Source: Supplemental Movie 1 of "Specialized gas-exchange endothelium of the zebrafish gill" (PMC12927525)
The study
The authors describe the anatomy, cell types and blood vessels of the adult zebrafish gill, using single-cell RNA sequencing, live light microscopy and electron microscopy. Gill arches carry rows of feather-like filaments; each filament has a central stalk with thin, paired lamellae on both sides.

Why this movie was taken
It is part of the basic description of the gill and its circulation in living adults. The file is edited from more than one view. It opens with a colour, apparently transmitted-light, overview of the gill (scale bar 300 µm). It ends with a closer fluorescence view labelled kdrl:eGFP, blood vessels (green; the caption says arteries) and gata1:dsRed, red blood cells (magenta; the caption says blood cells). For live gill imaging, adults with a defective gill cover were anaesthetised with tricaine; fluorescence was by spinning disk confocal. No treatment is stated. Frame interval and playback speed are not given, and the scale of the closing view is not known.

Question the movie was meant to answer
What do the gill's structures look like in a living adult fish, and where and how do blood cells move through them?

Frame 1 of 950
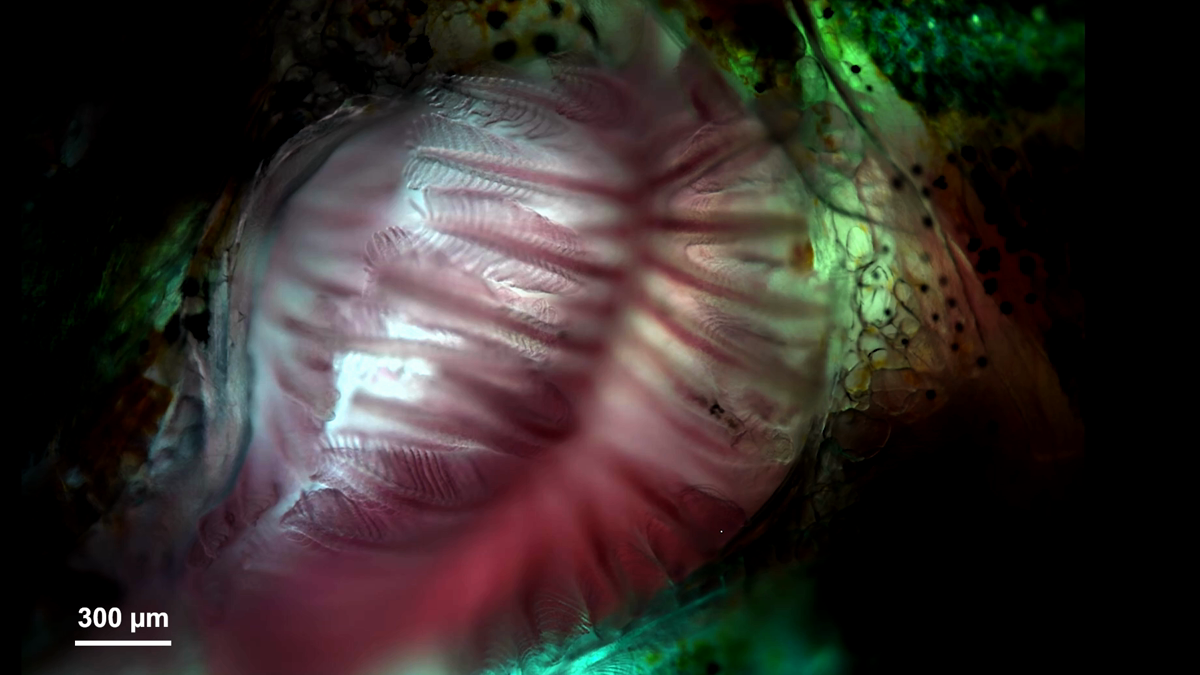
The adult zebrafish gill is a gas exchanger, exposed here by the defective gill cover. Filaments extend to both sides of a blurred, blood-rich axis, probably a gill arch or overlapping filament bases above the focal plane. Where filaments are in focus, their lamellae stand as closely spaced parallel ridges, multiplying the surface that meets the water.

From work on fish gills generally, the heart pumps oxygen-poor blood through afferent arteries into the filaments and then across the lamellae, where pillar cells hold open thin blood spaces. Blood running counter to the water takes up oxygen, loses carbon dioxide and leaves by efferent arteries. The movie will ask how this architecture looks in life and, with kdrl:eGFP vessels and gata1:dsRed red cells, which routes the cells take.

For now the gill appears intact and filled with blood: haemoglobin probably tints the filaments without any label, most strongly where tissue overlaps in depth. The bordering tissue holds large, rounded, clear cells, probably adipocytes, and compact dark spots that look like melanophores with their pigment drawn inward. Individual red cells are not resolved, and one frame cannot show whether blood is flowing or the gill is moving.

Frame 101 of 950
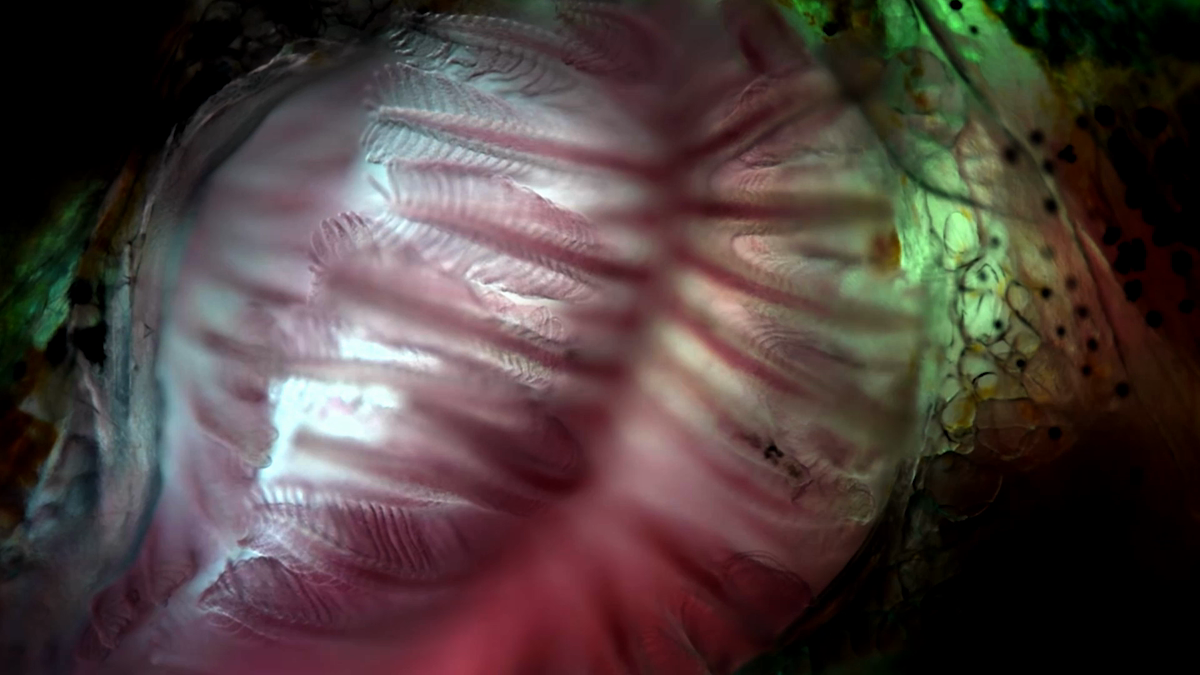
The gill did not visibly change. Filaments, lamellae and bordering cells keep the same relative positions while the view enlarges evenly, so this is an editor's zoom and not tissue swelling or moving. The lack of ventilatory movement or pulsing cannot be credited to tricaine, nor taken as stopped circulation, because this section may be a single still image.

The authors' outline does settle an anatomical point: the gill includes the filament rows on both sides of the blood-rich axis, while the probable adipocytes and most of the rounded melanophores belong to the surrounding tissue. A small, irregular dark cluster lies inside the boundary, among the filaments, and may be pigment cells of the gill itself.

By the opening scale bar, the sharpest lamellae repeat roughly every few tens of micrometres along a filament. Such close packing leaves only narrow water channels between them, which in fish gills generally keeps the diffusion distance for oxygen short.

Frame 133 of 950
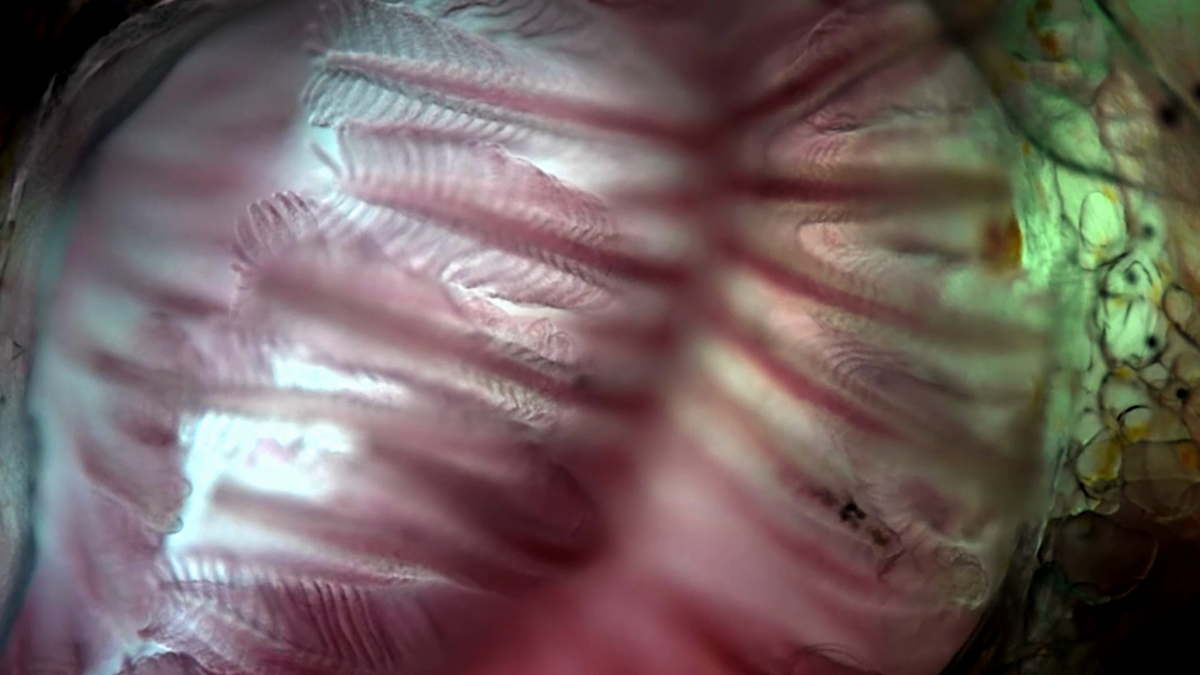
The gill itself again did not visibly change: filaments, lamellae and the dark cluster keep their arrangement while the editor's zoom continues, so there is still no evidence about flow.

The closer view does show how blood is distributed within a filament. In the sharpest filaments, a deep-red central stalk runs out from the axis, with much paler lamellae ranked along both its sides. If haemoglobin gives the tint, the stalk holds a thicker column of blood, probably in the filament arteries, while each lamella holds only a thin sheet. That fits the division of labour known from fish gills, with larger vessels for delivery and collection and thin lamellar spaces for exchange. The stalk is reddest near the axis and paler toward the tip, perhaps because its vessels taper as lamellae draw off blood, although tissue overlap and focus could also cause this. Afferent and efferent arteries cannot be told apart here.

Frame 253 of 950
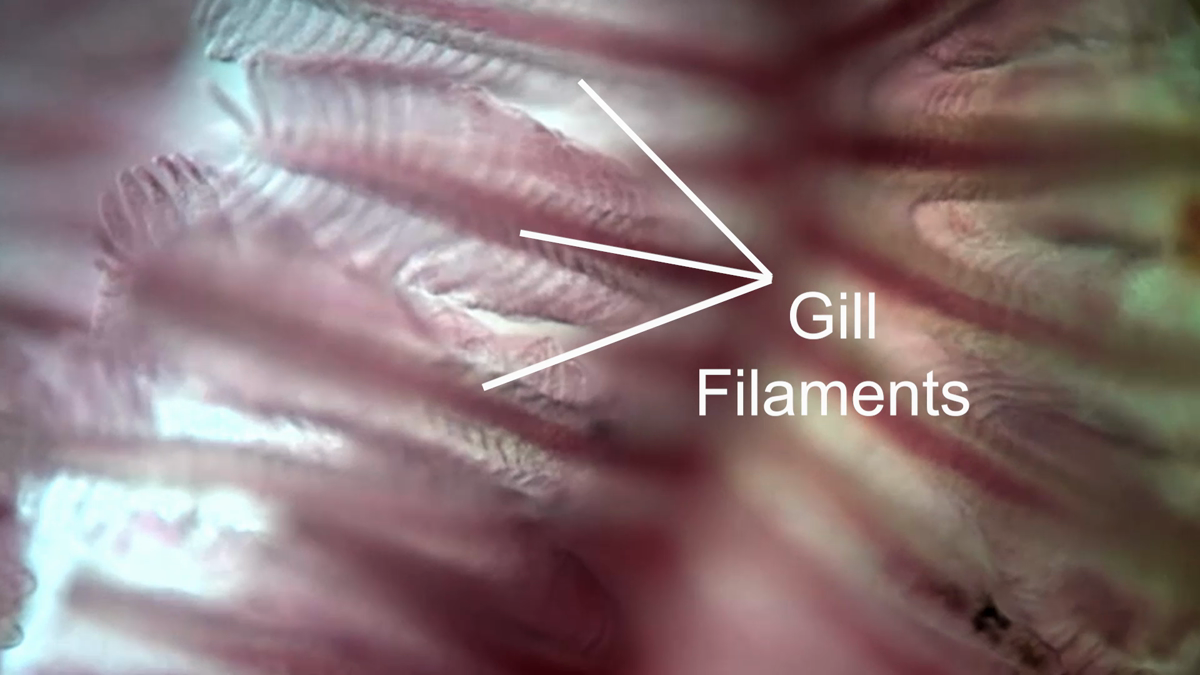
The gill is alive and pulsing. Once the editor's zoom ends, filaments and lamellae sway gently and regularly, about once every nine frames and by only a few micrometres, while the authors' label stays fixed. The opposite filament rows move with different timing, so the gill is not simply shifting as one block with the stage. The likeliest driver is the heartbeat, each surge of blood slightly stretching the filaments, but a small breathing movement could look the same. The whole view brightens by about two percent in the same rhythm; that could follow the movement or come from the lamp, so it is not evidence of filling. Without a real frame interval the rhythm gives no rate, and single red cells remain unresolved.

The authors' label identifies the repeating units as gill filaments, confirming that the blood-rich stalks and their ranked lamellae belong together as one structure. Several lie side by side, each joining the axis separately. In zebrafish each filament has its own afferent and efferent artery, which branch repeatedly to supply every lamella (PMC12517346). The filaments therefore work in parallel: blood is divided among many short exchange routes, which keeps resistance low and gives each lamella fresh, oxygen-poor blood. Direction of flow will need the fluorescent view.

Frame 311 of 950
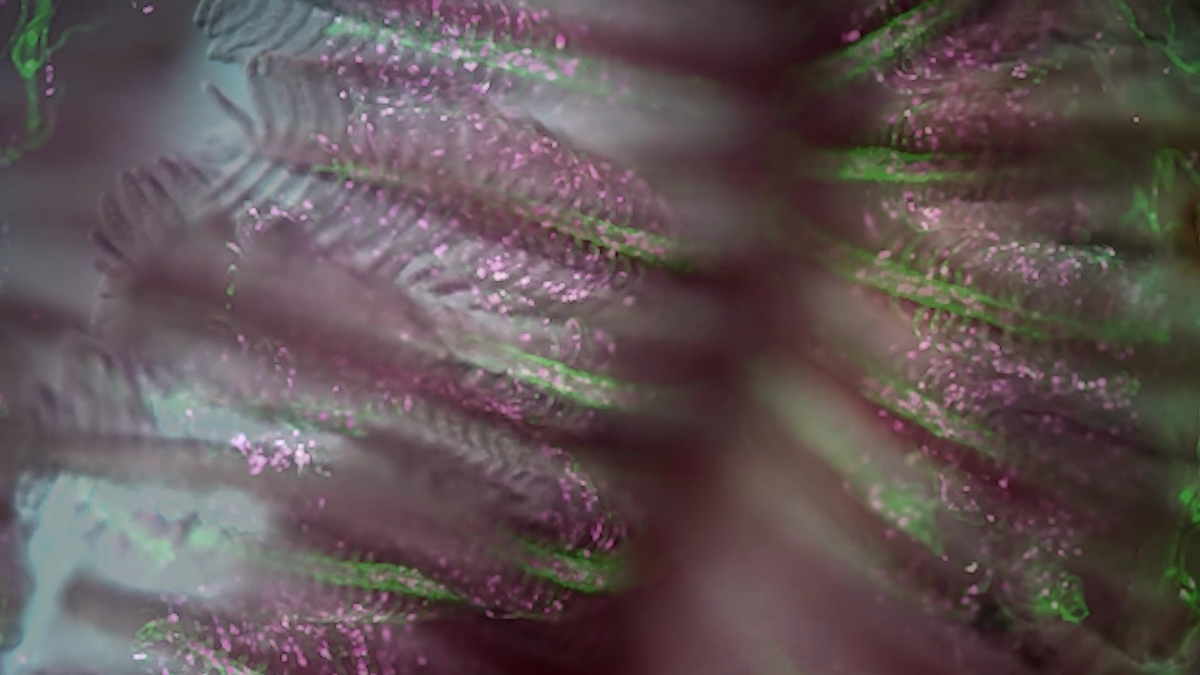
The gill's view is being dissolved into fluorescence, so the new signals are not vessels or cells switching on. They split the filament into two compartments. kdrl:eGFP marks endothelium in bands running lengthwise, roughly along the stalks and in places as parallel strands. gata1:dsRed red cells appear as many separate points on either side, where the lamellae stand, and also as paler points between the strands of the sharper stalks. This supports long blood-carrying trunks flanked by exchange spaces full of red cells.

Lamellar kdrl:eGFP is much weaker, confined to fine curved edges. In adult zebrafish a kdrl reporter lights only the endothelium of the outer marginal channel in each lamella, not the pillar cells that line the inner space (PMC12517346), so the pattern fits, although thin walls or focus could contribute. Branching kdrl:eGFP vessels also supply the bordering tissue. One blended frame cannot show flow, or separate afferent from efferent arteries.

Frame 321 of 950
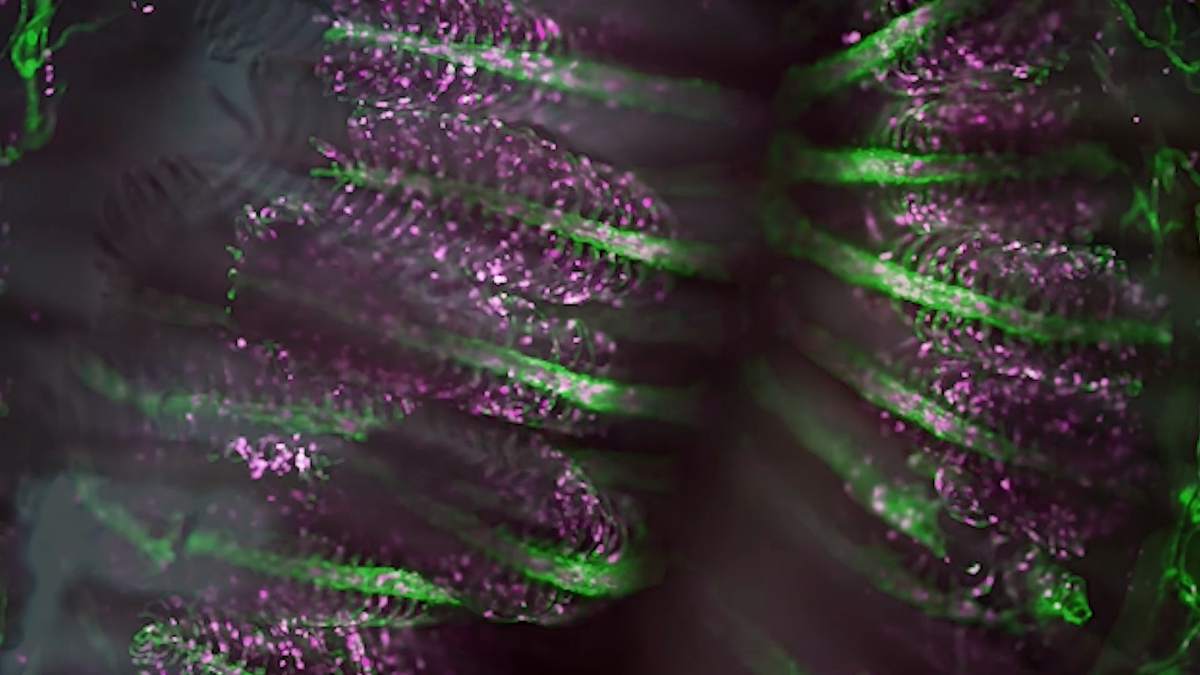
Red cells are inside the filament's long vessels as well as in the lamellae. As the transmitted-light view fades, gata1:dsRed cells stand out more clearly between the kdrl:eGFP-lined edges of several stalks. This supports the stalks as blood-carrying trunks, though it does not tell afferent from efferent.

The lamellae also carry a fine endothelial edge: curved kdrl:eGFP lines rim some of them, and one filament's margin shows a row of separate eGFP beads, perhaps one per lamella. In fish gills generally, endothelium lines the outer marginal channel while pillar cells line the inner sheet, so these are probably marginal channels.

The scattered red cells change arrangement from moment to moment, a first hint of flow, but the dissolve prevents tracking any cell. A dense cluster beside one filament holds its shape, so those cells are probably stalled or pooled, unless the signal is autofluorescence.

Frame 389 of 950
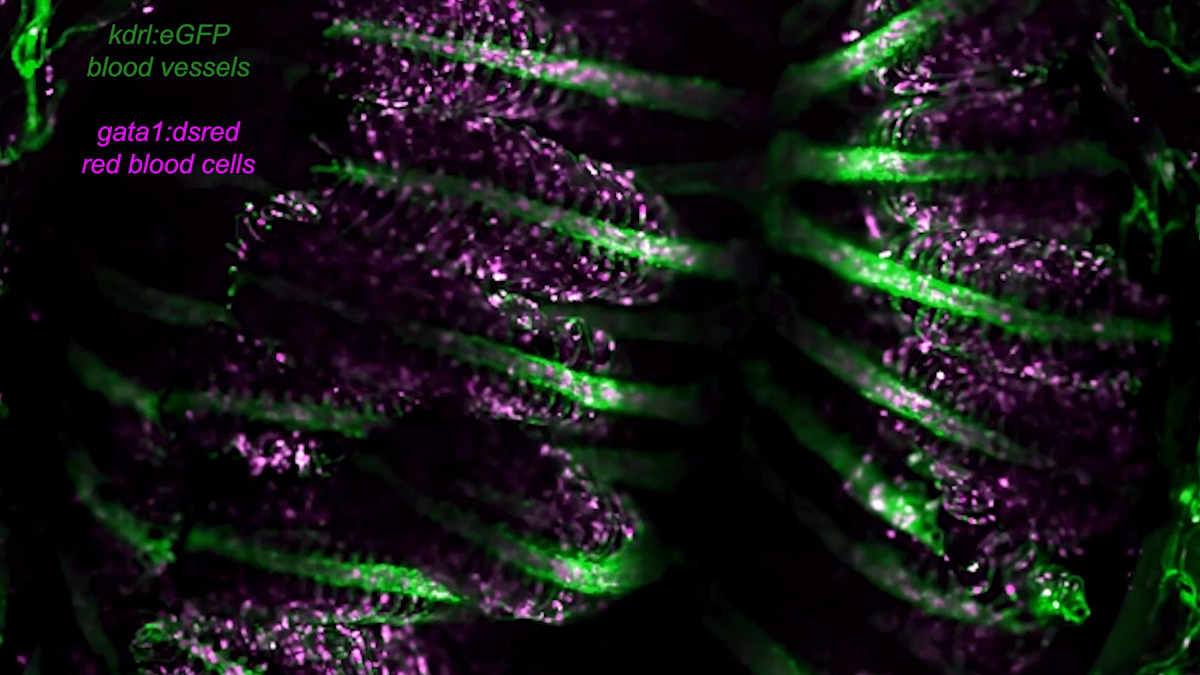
Blood is circulating through the gill, and in pulses. With the dissolve finished, gata1:dsRed red cells rearrange continually in stalks and lamellae, while the kdrl:eGFP walls and the beaded lamellar margin keep their arrangement. Twice, about 29 frames apart, the vessels jolt slightly and settle back, and at each jolt the red cells rearrange more abruptly than before or after. That links the movement to flow and is probably the heartbeat, though a breathing movement that also drives blood is not excluded.

Between jolts the red cells in the sharp stalks on both sides of the axis shift the same way, from filament base toward tip. These trunks are therefore probably afferent arteries, delivering blood from the arch. Real speed is unknown without the frame interval.

Short, evenly spaced kdrl:eGFP spurs project from several stalks toward the lamellae like comb teeth. They are probably the small arterioles that, in fish gills generally, connect a filament artery to each lamella; on an afferent trunk they would be inlets. Such repeated connections let the lamellae share blood in parallel.

The dense cluster beside one filament holds its shape amid this turnover, strengthening the case for stalled or pooled cells, though autofluorescence remains possible.

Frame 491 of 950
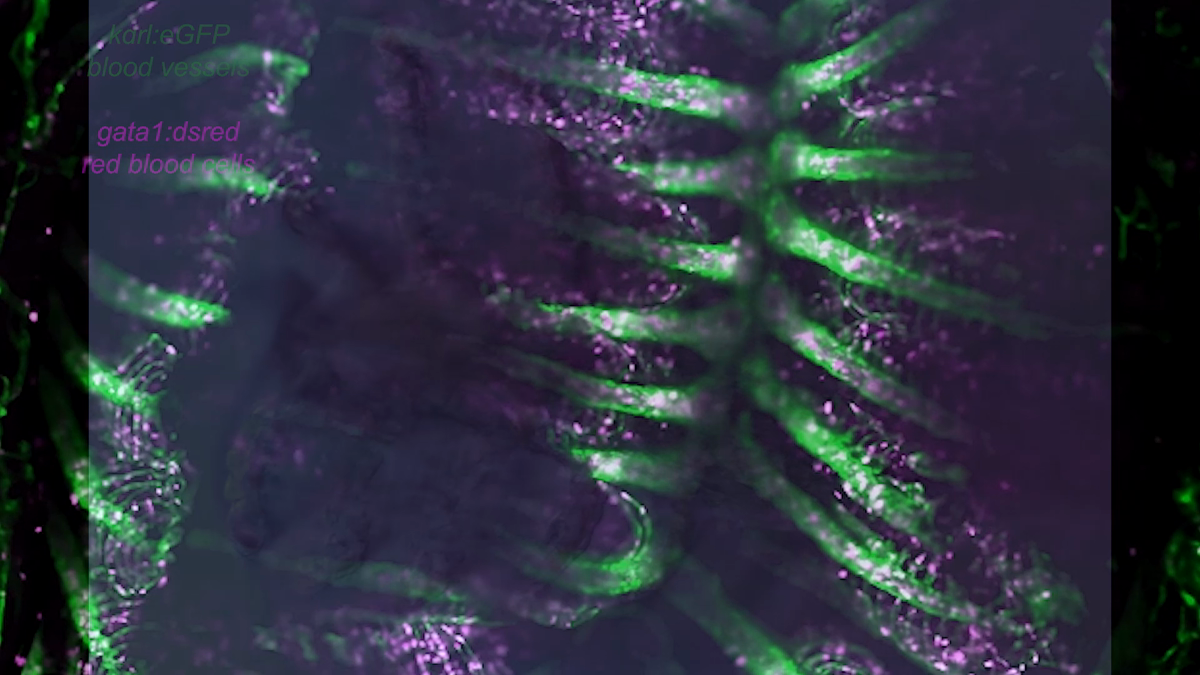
Red cells keep streaming from base to tip along the filament trunks, even as the focal plane moves, probably deeper, and reveals those trunks down to their roots. In the sharp stalks of both filament rows, gata1:dsRed cells shift tipward between successive moments. A focus change would brighten or dim cells without moving them along the vessel in one consistent direction, so this is flow. The small jolts recur about every 29 frames, each with a brief burst of red-cell rearrangement, which strengthens the case for a heartbeat-driven pulse.

The lamellae beside the mid-filaments fade while the sharp stretch of each stalk shifts toward the axis, so the filaments slope in depth. Two rows of kdrl:eGFP-lined stalks converge on a dark midline, packed with red cells almost to the base, where few lamellae appear. With flow running outward, these are probably the supply vessels joining arch to filament; the return vessels are not identified.

Nested curved kdrl:eGFP lines appear in another filament group to one side, supporting endothelium-lined lamellar margins. The dense cluster fades by defocus, so its fate is unknown. A new view is now dissolving in.

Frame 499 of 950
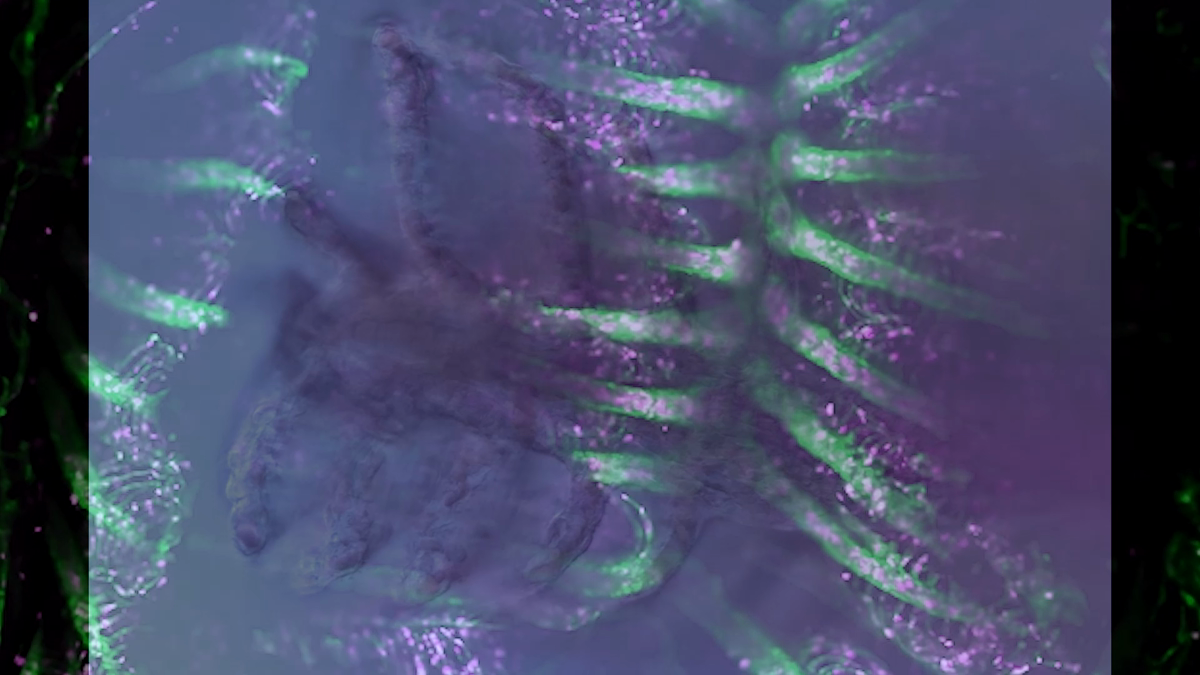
Red cells are flowing through the lamellae. In the filament group to one side, the nested kdrl:eGFP lines stay sharp and in place, so focus barely changes there, yet the gata1:dsRed points along them take up new positions within a few frames. Refocusing cannot easily explain that. In a stalk of the same group the cells all creep the same way, away from the tips of the neighbouring filaments, though which end is its base is hidden. Isolated dsRed points in the neighbouring tissue stay fixed, a useful contrast: those may be stalled cells or autofluorescence. Neighbouring lamellar cells cannot be matched reliably, so direction within the lamellae remains open.

The walls and stalks otherwise keep their arrangement, and their fading is the edit, not loss of signal or blood. The incoming transmitted-light view shows a dark axis with short, blunt, rumpled projections on one side and longer, thinner ones on the other. This is probably a closer view of one filament, its stalk flanked by lamellae seen at different angles, though the plates are not yet clear enough to be sure.

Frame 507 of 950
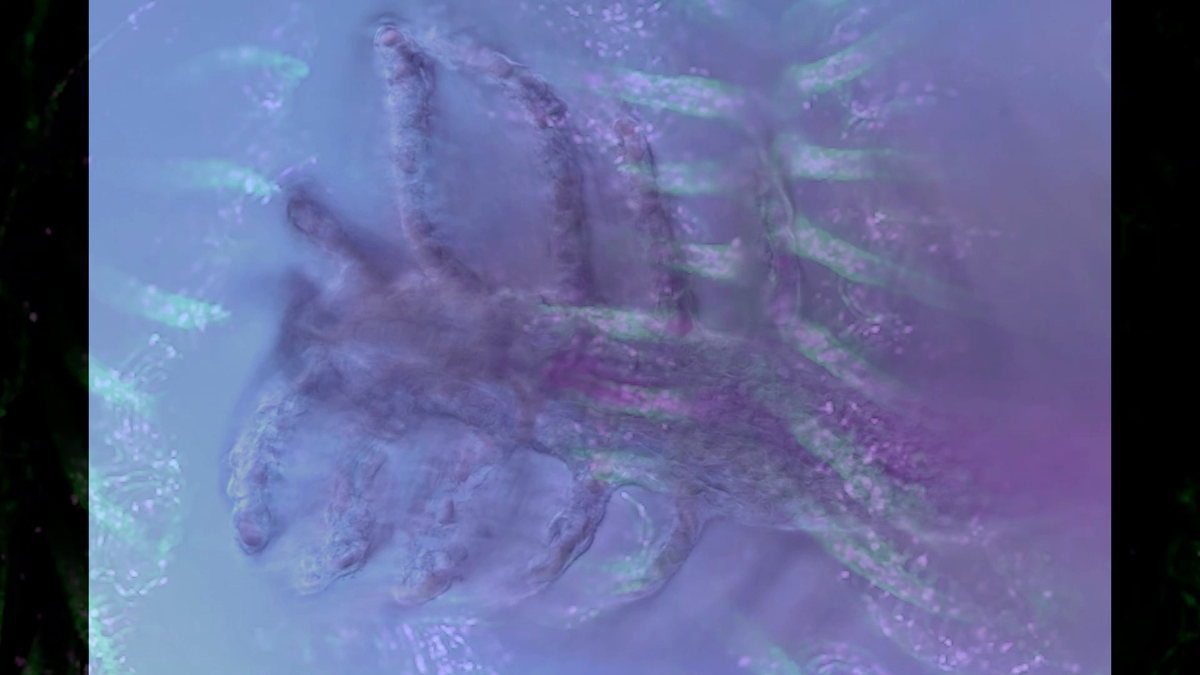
Red cells are still moving through a trunk vessel. In the filament group to one side, the kdrl:eGFP outline of a stalk stays in place while the gata1:dsRed points inside it keep creeping in the same direction as before, away from the tips of the neighbouring filaments. Isolated dsRed points in the neighbouring tissue again do not move. As this view fades, motion can no longer be read reliably in the other stalks.

In the incoming transmitted-light view, a deep-red streak runs along the thick axis, probably haemoglobin in a filament artery. The longer projections have bumpy margins, and the shorter, stouter ones look folded, with reddish tips on some. If that tint is blood, both sets are perfused, as lamellae on the two sides of one filament would be, the differences reflecting the angle at which each plate is seen. Neither set visibly changes shape while the view fades in.

